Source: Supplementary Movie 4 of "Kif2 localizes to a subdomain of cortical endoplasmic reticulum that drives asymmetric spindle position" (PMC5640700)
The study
The authors use transparent embryos of the ascidian Phallusia mammillata to ask how the cell cortex influences microtubules and spindle position during unequal cell division. One pair of blastomeres in the early embryo undergoes three successive rounds of such division, and these cells carry a cortical structure called the centrosome-attracting body (CAB).

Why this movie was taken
It is part of the basic description of microtubule organisation in live embryos, with no inhibitor or mutant protein mentioned; the frame label gives the 32-64 cell stage. Green is Ensconsin::3GFP, expressed from injected mRNA, which labels all microtubules. The CAB has no label of its own here. Single panel from live 4D confocal imaging; the printed label "Posterior" is at the bottom. The clock runs from 00:00 to 39:30 min over 80 frames, so about 30 s apart. Scale bar 30 µm. White circles in the last frame are not explained in the available text.

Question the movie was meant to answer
How are microtubules, asters and spindles organised in the posterior pair of blastomeres over this division cycle, and how do they compare within a cell and with neighbouring cells?

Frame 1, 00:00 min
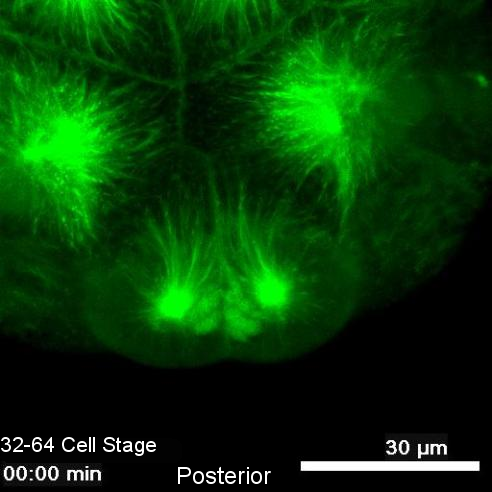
The two posterior-most blastomeres, mirror images across the midline and probably the B6.3 germline pair, are preparing for the last of their three unequal divisions. Earlier work shows that each cell inherits a CAB, a cortical domain rich in endoplasmic reticulum, polarity proteins and maternal RNAs; one spindle pole comes to lie near it, so cleavage makes a small posterior daughter that keeps the CAB and a larger sister. Cortical pulling, local microtubule shortening, or both could bring that pole close. Ensconsin::3GFP binds along microtubules, so the movie can test whether the aster facing the CAB differs from its partner and from asters in neighbouring cells.

Both posterior cells now look interphase: each has a compact, bright microtubule-organising centre and no spindle. Their arrays are already lopsided, with long bundles running anteriorly while few resolvable fibres reach the posterior cortex. Diffuse Ensconsin-rich patches flank the shared midline membrane, where the CABs probably lie; these may be dense short microtubules or probe held in CAB material. The larger anterior-lateral neighbours instead carry broad asters with fibres spreading widely through the cytoplasm, also without a spindle. Whether each posterior focus holds one centrosome or an unseparated pair cannot be resolved, and fibres outside this optical section would be missed.

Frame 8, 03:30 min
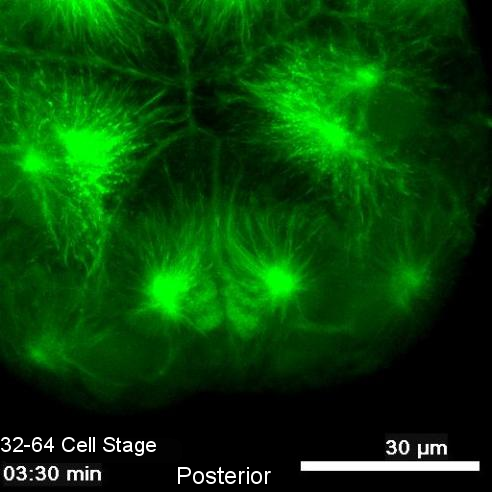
The neighbouring cells are moving toward mitosis, and their paired centrosomes are separating. In each anterior-lateral blastomere, two astral centres that blurred together at the start have become distinct and lie roughly 10 µm apart. On one side they flank a rounded, fibre-poor area that is probably an intact nucleus, suggesting late interphase or prophase. Motors sliding or pulling microtubules probably drive the separation. What the earlier note called single broad asters were therefore already paired centres.

Each posterior cell keeps its strong focus beside the Ensconsin-rich patch at the midline, while the long anterior bundles give way to a finer, more spread fan. From about 2:30 min, a weaker focus appears lateral to each cell, first on one side and then on the other, with curved fibres skirting a dark area between it and the strong focus. These may be the partner centrosomes across the nucleus, or asters of neighbours. The embryo's changing outline suggests a focal shift, so their appearance need not mean new assembly.

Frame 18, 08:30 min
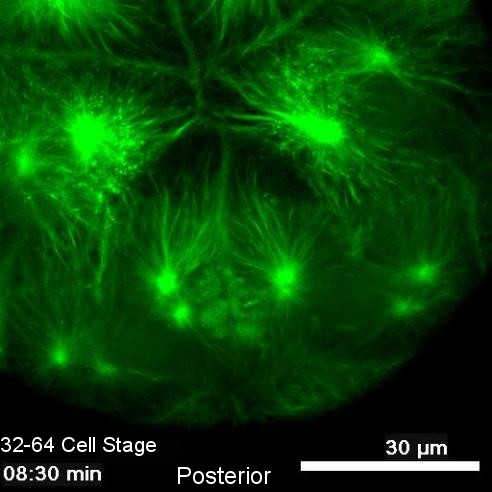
The posterior cells are now separating their duplicated centrosomes, the step that will give each spindle its two poles. In one of them the single strong focus lengthened by about 6 min and resolved by 7 min into two, now roughly 6 µm apart. The smaller focus lies posteriorly, along the edge of the Ensconsin-rich midline patch. The mirror-image cell shows only an elongated focus, so it may lag slightly, or its pair may be separating out of the optical section. The weaker lateral foci doubled earlier, from about 4:30 to 6 min. A cell entering mitosis normally has two centrosomes, so these are more likely the pairs of lateral neighbours, perhaps the B6.4 sisters, than the posterior cells' partner centrosomes across the nucleus.

In the anterior-lateral cells, the poles move further apart, to about 12 and 15 µm. No cell shows a spindle yet. The midline patches fade and look granular, with rounded gaps, fitting probe around CAB membranes or organelles better than ordered microtubules.

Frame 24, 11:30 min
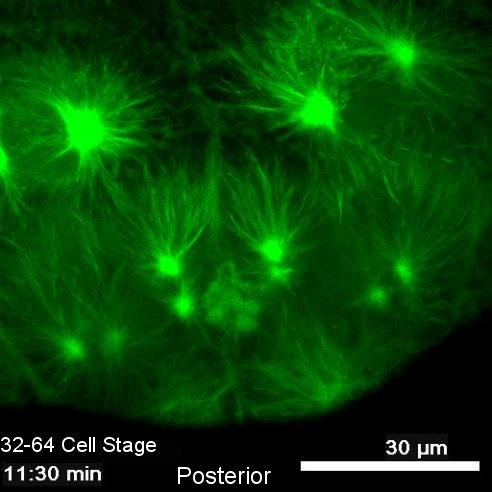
Both posterior cells now have a clearly unequal centrosome pair. In the mirror-image cell, the elongated focus divides from about 9:00 min, with the smaller focus again posterior; the pair is about 4 µm apart, against 7 µm in the other cell. In each, the larger anterior focus sends a long fan toward the anterior cell border, while its posterior partner, beside the Ensconsin-rich midline patch, carries short, sparse fibres. The difference therefore precedes any visible spindle. It could reflect weaker nucleation or, if the patch is CAB material, microtubules kept short near the CAB, although tilt out of the section may exaggerate it. The patch persists as a granular mass at the midline, so the earlier fading was not its loss.

The anterior-lateral cells probably advance through prophase: their poles reach about 16 and 18 µm apart, and scattered puncta give way to straighter astral spokes. The lateral pairs drift medially without separating further. A new fibre fan near the posterior margin may simply have entered focus.

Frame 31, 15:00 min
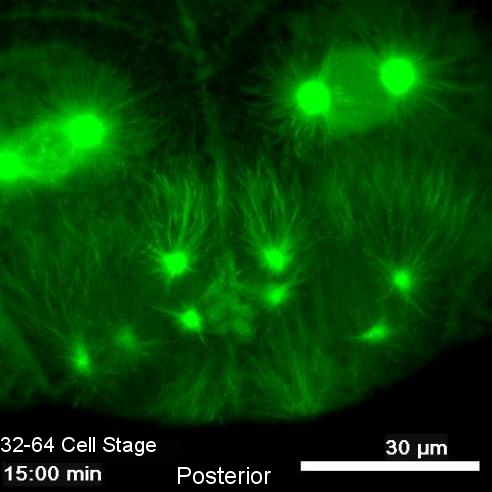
The anterior-lateral cells have entered mitosis while the posterior pair remains in a prophase-like state. Their nuclear envelopes have probably broken down, since Ensconsin floods the formerly fibre-poor nuclear areas, first in one cell from about 13:00 min and then in the other between 14:30 and 15:00. The first already has fibrous signal between its poles, a forming spindle; the second shows a mostly smooth fill, probably probe and tubulin entering before many microtubules assemble. Long astral spokes give way to compact, round asters, as expected when mitotic kinase activity makes microtubules shorter-lived. In the second cell the poles draw in from about 17 to 15 µm.

The posterior cells keep long anterior fans and continue separating their centrosomes, to about 9 and 6 µm; their posterior asters brighten but stay short-fibred. The lateral pairs now separate too, one reaching about 10 µm. Its anterior aster also has the longer fibres, so aster inequality alone cannot be attributed to the CAB.

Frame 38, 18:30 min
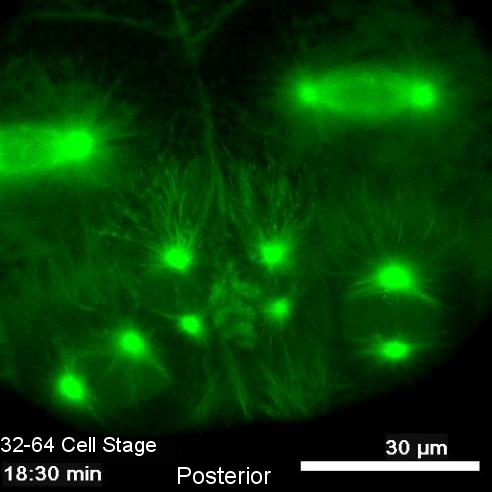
The anterior-lateral cells build their spindles while the posterior cells are still separating centrosomes. In the fully visible anterior-lateral cell, the Ensconsin-filled nuclear area becomes a tapered, fibrous spindle between 16:00 and 17:00, as its poles move from about 15 to 18 µm apart and its axis turns across the midline. Lengthening then slows to a near plateau at 19-20 µm, suggesting metaphase, though unlabelled chromosomes leave the stage uncertain. Its pole foci shrink, perhaps as microtubules shift into the spindle or through a change of focus.

The lateral asters brighten strongly after about 17:00, consistent with prophase centrosome maturation. Their poles reach about 12-13 µm apart, and fibres bend around fibre-poor areas that are probably intact nuclei.

The posterior pairs reach about 11 and 9 µm. Their anterior fans become finer and partly punctate, perhaps as microtubules become more dynamic near mitotic entry. The posterior asters stay smaller and close to the persistent patch, so separation has not erased the asymmetry.

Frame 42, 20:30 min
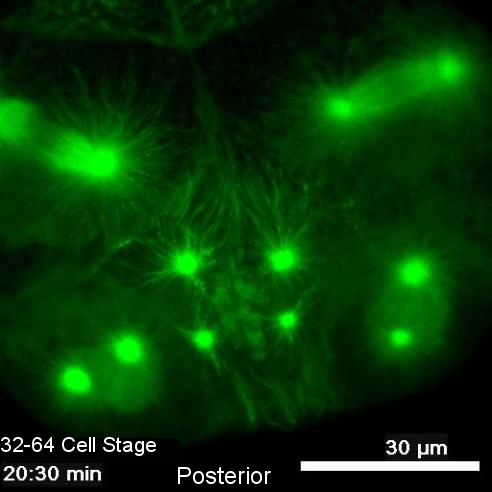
The anterior-lateral cells are probably entering anaphase, with the posterior pair still two stages behind. In one, the spindle midzone dims and narrows from about 20:00, leaving two bright half-spindles, while straight astral fibres regrow around the medial pole, as expected when mitotic kinase activity falls. The other's spindle slims and bends, its poles still about 20 µm apart, so its stage is less certain. Both spindles tilt in mirror fashion, medial ends turning posteriorly, perhaps through cortical pulling on the regrowing asters.

The lateral cells cross into mitosis: Ensconsin fills their nuclear areas at 19:30-20:00, first on the right and then on the left, the fibres bent around the nuclei vanish, and asters become compact. Their poles draw in from about 13 to 11 µm, repeating the earlier anterior-lateral sequence.

The posterior cells show no nuclear filling. Their centrosomes reach about 13 and 10 µm apart; the anterior asters become more radial, with bright puncta nearby. The posterior asters remain smaller but now carry a few distinct fibres, so they can still support microtubules.

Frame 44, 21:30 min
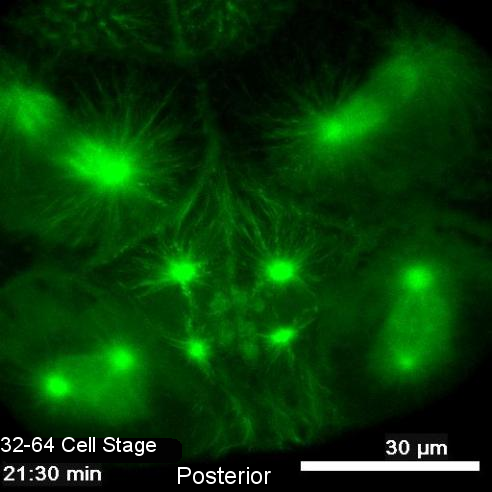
The second anterior-lateral cell now appears to join its mirror partner in anaphase. Its spindle midzone dims between two brighter half-spindles while straight fibres lengthen around the medial pole, which moves further toward the posterior midline even allowing for a shared drift. The outer pole loses its sharp focus, probably by tilting out of the section, so spindle length can no longer be judged. In the partner, the gap between half-spindles clears further and the medial aster widens, consistent with continuing astral growth as mitotic kinase activity falls.

The lateral cells begin spindle assembly: Ensconsin signal now spans the space between their poles, which move apart from about 11 to 12 µm and 11 to 15 µm as their foci dim, perhaps through microtubules shifting into the spindle.

The posterior cells remain prophase-like, with centrosomes about 13 and 11 µm apart. A beaded strand links one pair, probably microtubules skirting an intact nucleus. The posterior asters remain smaller, without clear further approach to the patch.

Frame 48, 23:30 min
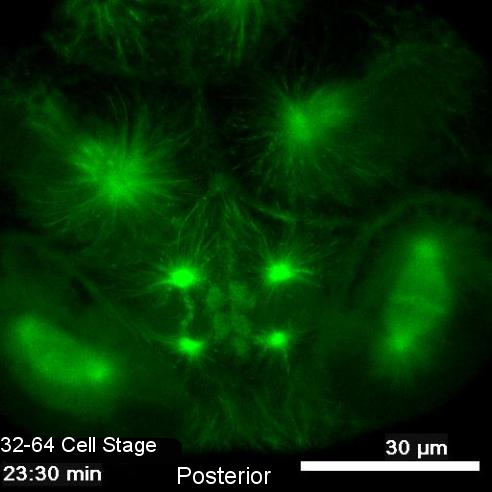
The left lateral cell is orienting its spindle while the posterior pair remains prophase-like. Between about 22:00 and 23:30 that spindle swings roughly 50°, its medial pole moving posteriorly, and lengthens from about 12 to 14 µm. With asters this compact, cortical pulling on a few fibres is one possible driver; cell movement or tilt could contribute. The right lateral spindle lengthens to about 16 µm with little rotation, and from 22:30 a thin band crosses its equator, suggesting metaphase alignment, though chromosomes are unlabelled.

The anterior-lateral cells progress through late anaphase or telophase: their medial asters spread, sharp pole foci diffuse, and half-spindles loosen.

The posterior cells show no nuclear filling, and the beaded strand persists in one. That cell's centrosomes draw in from about 13 to 11.5 µm, while the other pair stays near 11 µm. Their anterior fans thin, consistent with approaching mitotic entry. The posterior asters remain smaller, and the midline patch now extends between both asters of each cell rather than beside the posterior one alone. One posterior aster sends fibres anterolaterally, so short fibres are not uniform around it.

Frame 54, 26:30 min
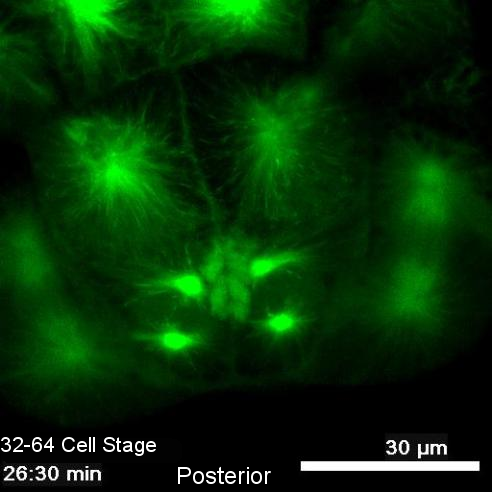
The posterior cells now look late-prophase, while both lateral cells pass into anaphase. In each posterior cell the long anterior fan gives way to fibres sweeping laterally around a dark, fibre-poor area, probably the intact nucleus. The beaded strand breaks up, and the poles draw in from about 11.5 to 10 µm. The posterior asters grow until the pair looks less unequal.

The pole axis tilts as the anterior aster moves medially to within 2-3 µm of the granular midline patch, with few fibres on its patch-facing side; the posterior aster now lies about 6-7 µm from it. The patch itself brightens strongly, by more than half since 24:00, and its visible part extends further anteriorly. If the patch is CAB material, the anterior pole is becoming the CAB-side pole, though the changing embryo outline suggests that a focal shift contributes to the brightening and to these distances.

In the right lateral cell, the equatorial band is lost by 24:30, the spindle lengthens to about 19 µm by 25:00, and a midzone gap opens by 26:00, fitting chromosome separation. The left spindle rotates further, mostly before 25:00, then also splits.

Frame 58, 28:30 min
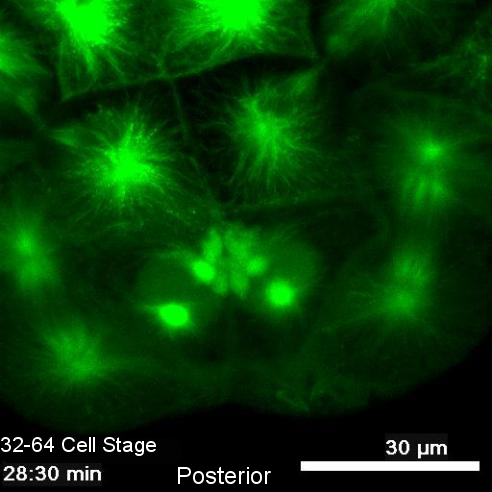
The posterior cells are now entering mitosis, and their aster inequality has reversed. A smooth Ensconsin signal fills the formerly dark nuclear area of the right cell at 28:00-28:30 and is only beginning to rise in the left, as expected when the nuclear envelope breaks down, while the fibres sweeping around the nuclei retract or thin and the asters become compact. The anterior poles close the remaining gap and now abut the granular midline patch. They shrink or dim there, especially in the right cell, leaving the posterior aster larger. If the patch is CAB material, local microtubule shortening there could both draw the pole in and reduce its aster; cortical pulling or tilt out of the section could also contribute. The right cell's poles close from about 10 to 7 µm, the left's only to about 9 µm.

The lateral cells continue anaphase: the right spindle lengthens to roughly 25 µm, with distinct bundles in its separated half-spindles, and astral fibres regrow. The anterior-lateral asters brighten and radiate long fibres, fitting mitotic exit.

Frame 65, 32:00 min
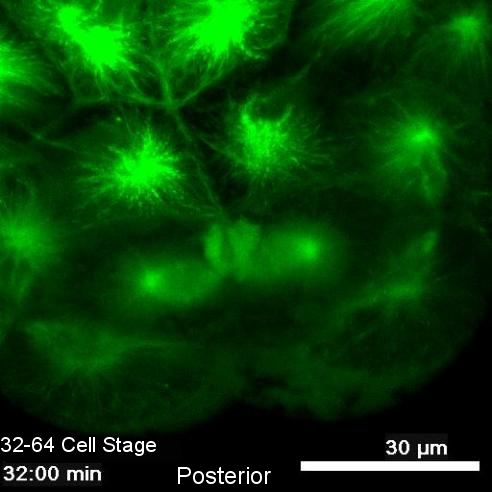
The posterior cells are assembling their spindles and turning them to point at the CAB region. The patch-side poles stay beside the Ensconsin-rich midline patch while the outer poles swing laterally and anteriorly, turning each axis about 40° by 29:30 until it lies roughly across the midline. The poles first draw in to about 6.5 and 4 µm. From 30:00 the pairs lengthen, and by 31:00 Ensconsin signal spans from each outer pole to the patch, a forming spindle about 10 µm long. The patch-side foci fade and are no longer distinct by 31:00, while the outer ones dim but persist. This fits one pole held near the CAB with its aster suppressed, although tilt could hide that pole.

The patch outlasts the loss of long fibres, which argues further against ordered microtubules.

The lateral half-spindles loosen and their asters spread, suggesting telophase. In one anterior-lateral daughter, fibres curve around a dark area from about 31:00, probably a re-forming nucleus.

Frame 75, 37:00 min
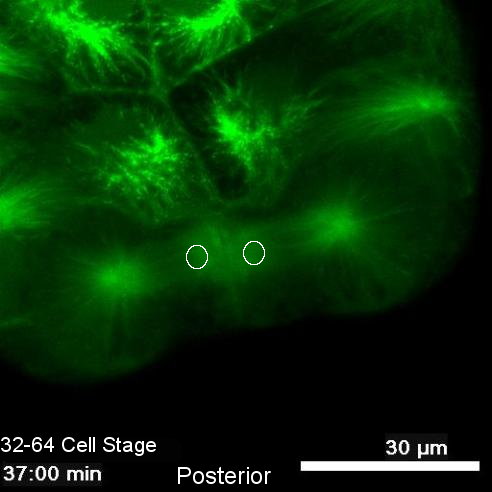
The posterior cells are probably going through anaphase, with the outer poles moving away from the CAB region. Each spindle still spans from its outer pole to the midline patch at 33:30. By 34:30 a dimmer gap opens on both sides between the outer signal and the midline, and by 35:30 it has widened, leaving a distinct outer half-spindle, fitting chromosome separation. The two outer poles move apart without a pause, from about 27 µm at 32:00 to 32 µm at 34:30 and 39 µm at 37:00, fastest after 36:00.

Straight fibres then regrow around both outer poles by 37:00, as expected when mitotic kinase activity falls. No comparable aster appears at the midline, only faint fibres, so each cell's asters look strongly unequal on the way to unequal cleavage, though no furrow is evident. The patch blurs and dims, but the retreating embryo edge suggests a focal shift, which could also hide the inner poles.

In the earlier-dividing anterior-lateral daughters, compact asters reorganise into branching, beaded bundles around fibre-poor areas, fitting interphase. The right lateral aster becomes a long, medially directed fan.

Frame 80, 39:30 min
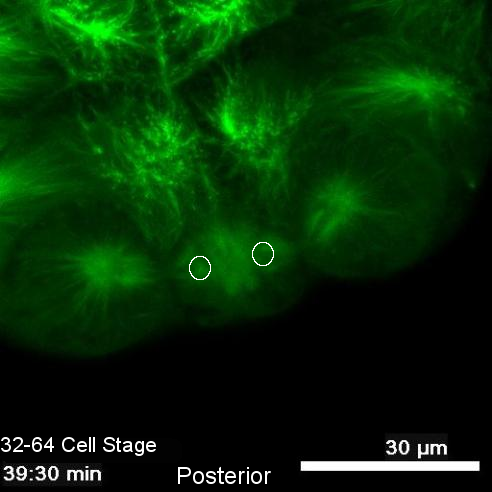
The posterior cells now complete most of their unequal cleavage, cutting off a small daughter on each side of the midline. Furrows indent the posterior margin from about 37:30, and by 38:00-38:30 dark boundaries cross the section between each outer aster and the midline, with little change afterwards. Each small daughter is roughly 11-12 µm wide, against nearly 30 µm for the right-hand sister. The spindle's offset toward the midline probably placed its midzone, and so the furrow, there; final abscission cannot be seen.

The Ensconsin-rich patch becomes distinct again within the small daughters, as expected if it is inherited CAB material, so its earlier dimming was not loss. The small daughters show no clear aster, whereas their sisters have radial fibres reaching widely. In the right sister, remnant half-spindle bundles splay around a fibre-poor gap facing the furrow, perhaps the chromosomes or a re-forming nucleus. The outer poles separate further to about 43 µm by 38:00 and then stop, as expected once the spindles have finished elongating. The circles probably mark the two small daughters rather than the CAB: in the companion movie of the 8-16 cell division they lie inside the small daughters, away from the Kif2-labelled CAB. Here they enclose no distinct aster.

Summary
Each posterior blastomere places one spindle pole near the CAB, so cleavage makes a small daughter beside it. The CAB is unlabelled; I infer its position from a granular, Ensconsin-rich patch at the midline. Through interphase and prophase (00:00 to about 26:00), the posterior cells sent long fibres anteriorly. Their centrosomes separated from about 7:00, with the anterior aster larger. Meanwhile the anterior-lateral cells entered mitosis at about 13:00-15:00 and the lateral cells at about 19:30-20:00. By 26:30 the anterior pole of each posterior cell had moved to within 2-3 µm of the patch. From 28:00 to 29:00 Ensconsin filled the nuclear areas, right before left, probably marking envelope breakdown, and the patch-side aster became the smaller one. Spindles formed and turned across the midline by 31:00. A gap opened in each by 34:30, probably anaphase, and the outer poles moved steadily apart, regrowing asters by 37:00. Furrows from 37:30 then cut off small daughters, roughly 11-12 µm wide, that contained the patch, although completed abscission was not seen.

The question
Partly answered. Within each posterior cell, the asters differ before a spindle forms (11:30, 21:30), and the inequality reverses as the anterior pole reaches the patch (28:30). The spindle then spans from the patch to a lateral outer pole (31:00-33:30), and only the outer aster clearly regrows (37:00, 39:30). Anterior-lateral and lateral cells instead build spindles with two distinct poles and no patch contact (21:30, 28:30), though one lateral pair was also unequal at 15:00. The frames cannot establish that the CAB causes the inequality, or distinguish cortical pulling from microtubule shortening. Focal shifts could hide the inner asters: in the companion movie of the previous division, the small daughters do show clear microtubule arrays.

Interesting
First, the larger prophase aster becomes the smaller, patch-side aster. The centrosome's surroundings, rather than its initial strength, may therefore set aster size. I am moderately sure, because tilt contributes. Tracking both centrosomes through full z-stacks with a centrosome marker and EB3, then ablating the CAB region, would test this.

Second, mitotic entry is staggered: the posterior pair follows the anterior-lateral cells by about 13-15 min and the lateral cells by about 8-9 min. Earlier work in this species reports that B6.3 and its sister B6.4 lag the rest of the embryo by about 10 min (PMC5319837), so the posterior lineage may restrain mitotic entry. The order is fairly certain, the cause unknown. Histone imaging with a Cdk1 activity sensor would time it, and altering cell-cycle regulators in single blastomeres would test cause.

Third, the patch stays Ensconsin-rich while long fibres disappear, and reappears in the small daughters. Its brightness is not constant: it falls until about 24:00, rises by more than half by 27:00, then falls again, partly with focus. Ensconsin may bind or be trapped among CAB membranes, or very short, stable microtubules may persist. Persistence is fairly certain, its basis is not. Co-imaging ER, a CAB marker and tubulin, with and without nocodazole, would separate these.

